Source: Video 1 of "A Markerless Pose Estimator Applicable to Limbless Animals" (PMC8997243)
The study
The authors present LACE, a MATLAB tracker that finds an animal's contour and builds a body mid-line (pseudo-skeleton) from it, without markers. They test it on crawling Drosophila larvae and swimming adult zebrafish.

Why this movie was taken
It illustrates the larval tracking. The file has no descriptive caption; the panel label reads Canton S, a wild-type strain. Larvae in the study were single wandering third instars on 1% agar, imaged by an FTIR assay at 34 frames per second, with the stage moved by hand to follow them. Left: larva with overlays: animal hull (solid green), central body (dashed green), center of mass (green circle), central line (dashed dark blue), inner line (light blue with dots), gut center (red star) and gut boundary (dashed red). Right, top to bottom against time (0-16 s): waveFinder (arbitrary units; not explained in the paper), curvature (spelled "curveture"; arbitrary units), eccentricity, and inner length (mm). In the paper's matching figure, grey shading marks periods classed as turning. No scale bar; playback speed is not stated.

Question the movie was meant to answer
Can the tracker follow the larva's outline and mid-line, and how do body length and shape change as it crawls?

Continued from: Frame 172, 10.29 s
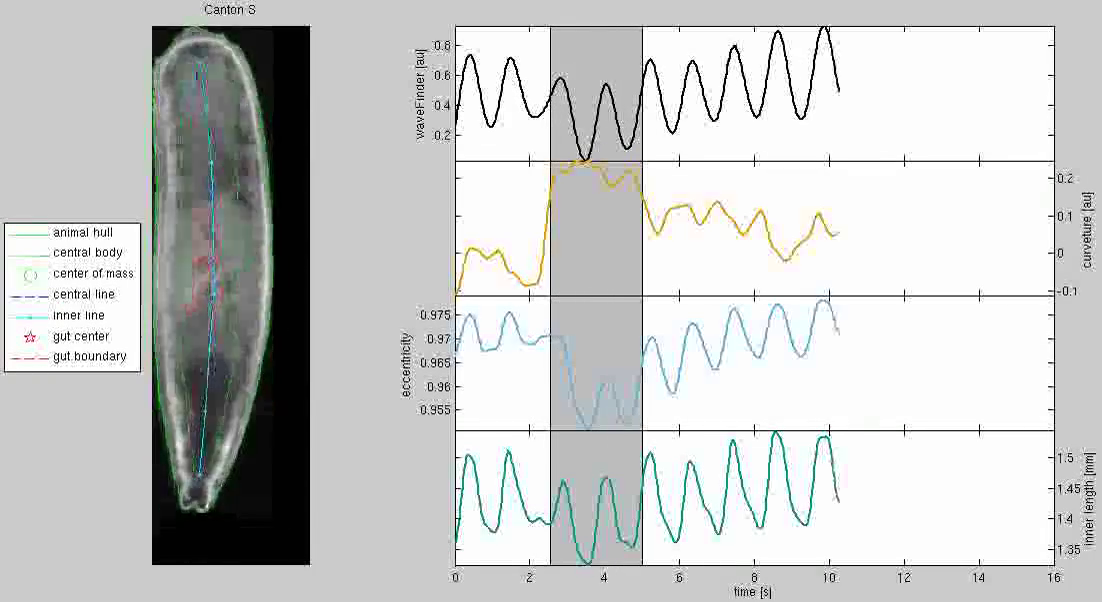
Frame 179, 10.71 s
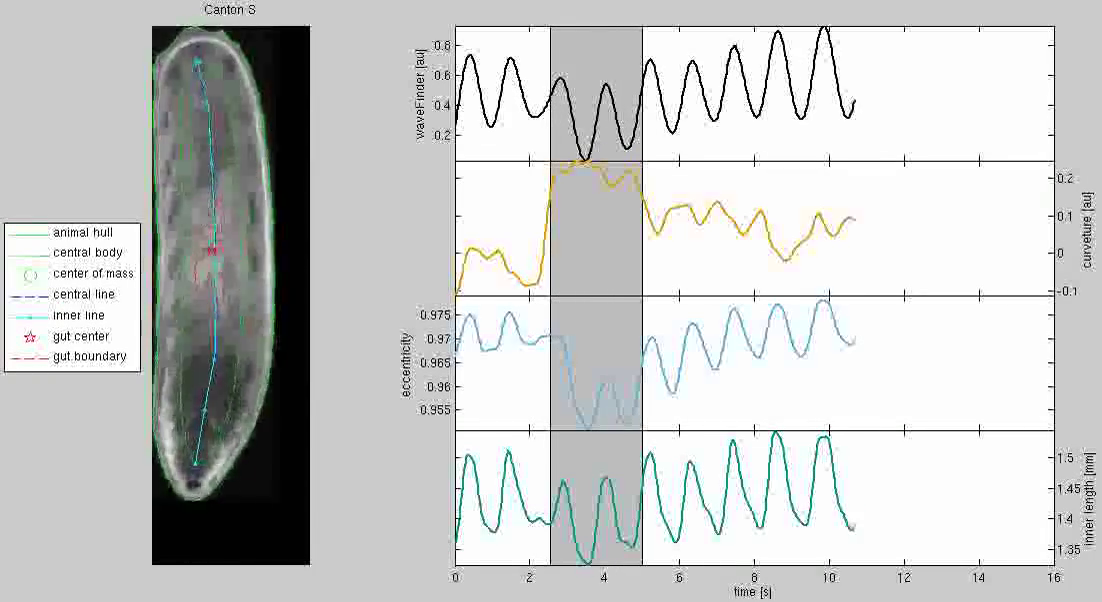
The contraction wave runs forward through the larva, which finishes shortening and is just turning into the next extension. Inner length slows from about 1.43 mm to a floor near 1.38 mm at roughly 10.65 s. A shallow waist on the concave flank moves headward, from under 40% to almost half of the body length between 10.41 and 10.53 s, then flattens. The head stays notched until about 10.47 s, then closes into a rounded cap while the region behind it broadens, probably as haemolymph pushed ahead of the wave fills the front and retractors hold the mouthparts in.

The pale mid-body patch takes part again: its rear edge shifts tailward by several percent of body length as the waist passes, then recovers, and the tracked gut centre jumps and drifts with it, as near 0.96 s. The repeat shows it is locked to the stride, but gut movement and local brightening cannot be separated. WaveFinder again turns up about 0.1 s before length.

Curvature returns to about 0.09, so uneven tension still shows at contraction. Flank patches reappear faintly before any real extension, so stretch alone does not explain them; transverse muscles that contract once a wave has ended [PMC10409504] would fit. Minima are now about 1.3 s apart, the longest such interval since the turn.

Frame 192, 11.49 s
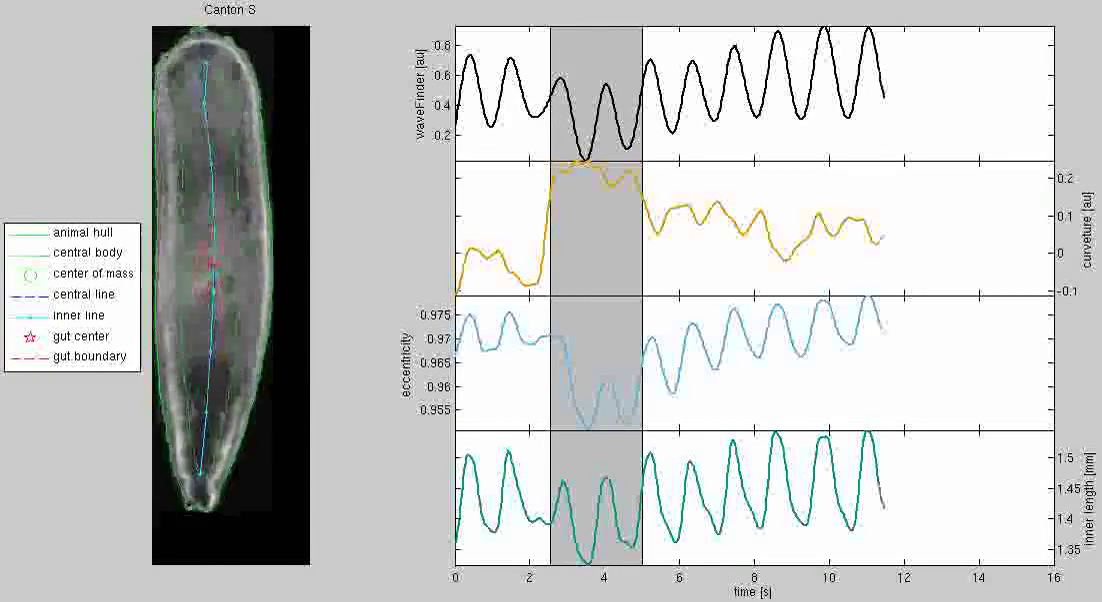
The larva makes one more forward stride and is now well into shortening. Inner length rises from about 1.38 to 1.54 mm by roughly 11.05 s, then falls to 1.42 mm. The head hooks toward the concave flank at 10.95 s, draws back slightly near 11.07 s and reaches again, now realigned, near 11.19 s before folding into two lobes behind a narrowing neck from about 11.25 s. The previous stride had a similar hook and double reach yet its short phases were about 1.3 s apart, so neither feature alone explains its length.

Curvature falls from about 0.09 to 0.03-0.05, showing that the anterior bias again fails to spread into a turn. Flank patches line up in many segments during extension and fade with shortening.

The tail end is now broad while the head tapers, whereas at the length minimum the front was fuller and the tail narrower. That order fits a tail-to-head contraction displacing haemolymph forward. The gut keeps its fractional position.

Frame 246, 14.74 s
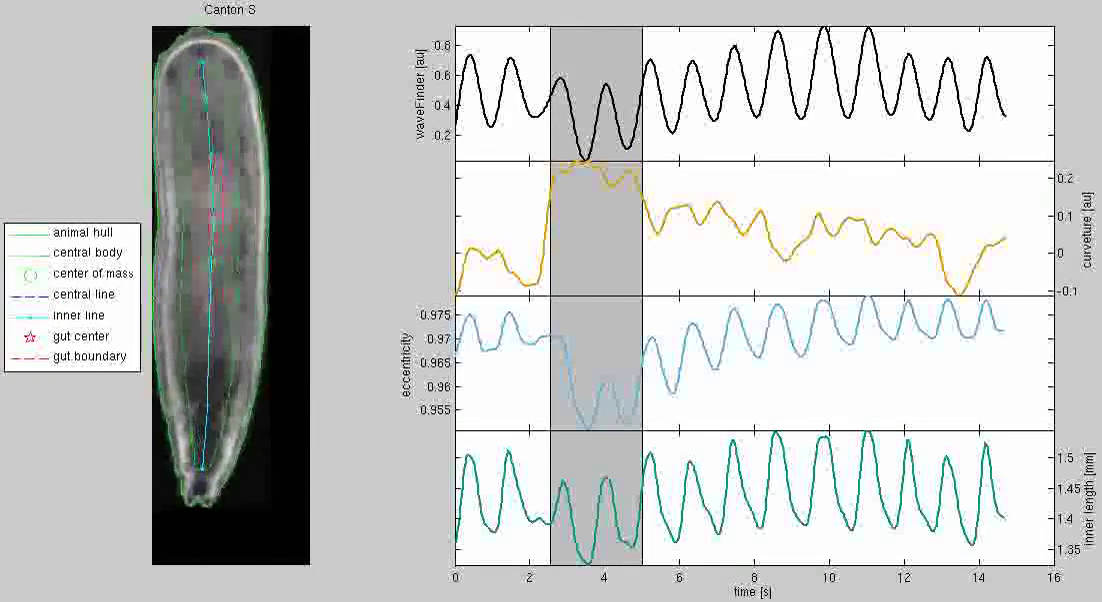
The larva keeps crawling without a break and briefly bends to the side opposite its earlier turn. Three more length peaks arrive near 12.1, 13.1 and 14.2 s, a slightly quicker beat of about 1.05 s. Curvature swings from about 0.03 to -0.1 around 13.5 s, then recovers to 0.04.

The head hooks sideways, still notched, and stays bent as the body shortens to about 1.36 mm. It rounds off and realigns as the next extension begins, so the mouthpart sequence continues through the bend. Eccentricity shows no extra drop, unlike in the earlier turn, so the trunk stays largely straight. The bend stays in the front third of the body instead of moving back toward the tail. Anterior muscles on the other side probably contracted more strongly for part of one stride, and the larva did not follow its head into a new direction. It may be a brief course correction or a rejected probe.

The flank patches return during each extension, strongest on the same flank as before although the bend has just reversed. Concavity therefore does not decide which flank shows them; body roll or uneven agar contact fits better.

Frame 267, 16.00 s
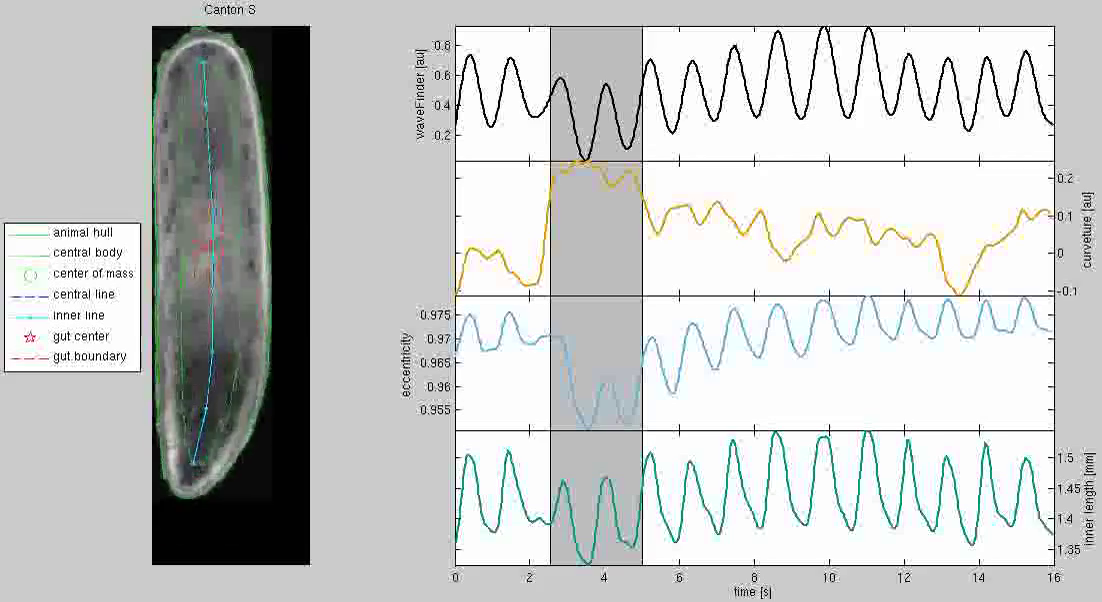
The larva makes its fourteenth and last recorded stride with its head bent back toward the side of the original turn. Inner length eases to about 1.39 mm, rises to 1.50 mm near 15.25 s, then falls to 1.37 mm by 16 s. The notched head rounds off before the reach and hooks sharply at about 15.16 s. It partly realigns, notches again during shortening and ends as a smooth cap, with the front fuller and the tail narrower.

The stride still takes about 1.05 s, so aiming the head again does not slow the beat. Curvature climbs to about 0.11 and stays there through shortening, but eccentricity shows no extra drop. The anterior left-right bias probably persists without strongly recruiting the trunk, unlike in the earlier turn. The movie ends before showing whether it would grow into one.

Across the movie, peaks average 1.14 s apart, and steering changes the peristaltic rhythm without stopping it for more than one held stride. Flank patches return between contractions, and in many strides a waist runs headward along the body, the visible trace of the body-wall wave even though single segments cannot be measured.

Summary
A Drosophila larva crawls as a muscular, fluid-filled tube: contracting segments shorten the body, and haemolymph pressure helps push out whatever relaxes. This wild-type larva made fourteen strides in 16 s, averaging 1.14 s apart, with inner length cycling mostly between about 1.37 and 1.54 mm. The head thrust out during each extension, usually notched as the body shortened, and rounded off near minimum length. In many strides a waist ran headward along one flank during shortening, at roughly 0.1 s per segment, close to the 0.09 s reported for third instars [PMC9199175].

After two straight strides, the larva held its short posture at about 1.95-2.6 s and swept its head from one side to the other. The bend then moved back along the body while it kept crawling, reaching the rear fifth by about 6.2 s, so the trunk followed the head around the turn. Reaches grew to about 1.54 mm by 8.6 s. Smaller bends followed, to the opposite side at 13.5 s and back by 16 s, without moving down the trunk or stopping the rhythm. In thermotaxis, turns likewise combine uneven anterior contraction for the sweep with peristalsis to straighten the body [PMC3156121].

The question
The movie answers it partly. The hull and mid-line follow the larva when straight (1.14 s), fully extended (8.72 s) and curved (3.79 s), without a prolonged loss, although the mid-line kinks briefly at 2.11 s. Length rises and falls with each visible head reach, and eccentricity largely follows it. In the turn, curvature exceeds 0.2 while eccentricity falls to about 0.95, and both recover. Smaller curvature rises at several short phases are the contraction waist passing, so curvature alone does not mean turning.

There is no manual tracing, so accuracy is untested. The gut region is less reliable: it shrinks when the image dims at 8.78 s, and its jumps near 0.96 and 10.41 s mix a real, stride-locked change in the pale region with tracking error. The scale implies a whole larva of about 1.6 mm, against about 3.5 mm measured for third instars [PMC9199175]. The inner line omits both tips, but that does not explain the gap, so calibration needs checking. Travel and anchoring are not resolved.

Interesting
Regular dark patches appeared along the flanks in many segments within about 0.1 s of one another during extension, and faded as shortening began. Lateral transverse muscles contract synchronously between waves, and the length of that interval sets crawling speed [PMC10409504]. The patches may be those muscles dimpling the flank; cuticle lifting off the agar is the alternative. The timing is fairly certain, the cause is not. Contact imaging with calcium imaging of transverse muscles would decide.

The turn began in a held stride, and there the patches lasted about 0.8-0.9 s instead of about 0.5 s. Perhaps a full head sweep prolongs the interval between waves, while the smaller head bends later, which did not slow the beat, do not. Confidence is low, with one turn. Many turns could be aligned to stride phase and tested by silencing the interneurons that control this interval.

Extension took about 0.4 s and shortening about 0.75 s in many strides, matching a quick reach between waves and a slower, segment-by-segment contraction. In at least half of the strides the head drew back slightly on the plateau and reached again, perhaps placing its mouth hooks. High-resolution contact imaging at the head could test that.

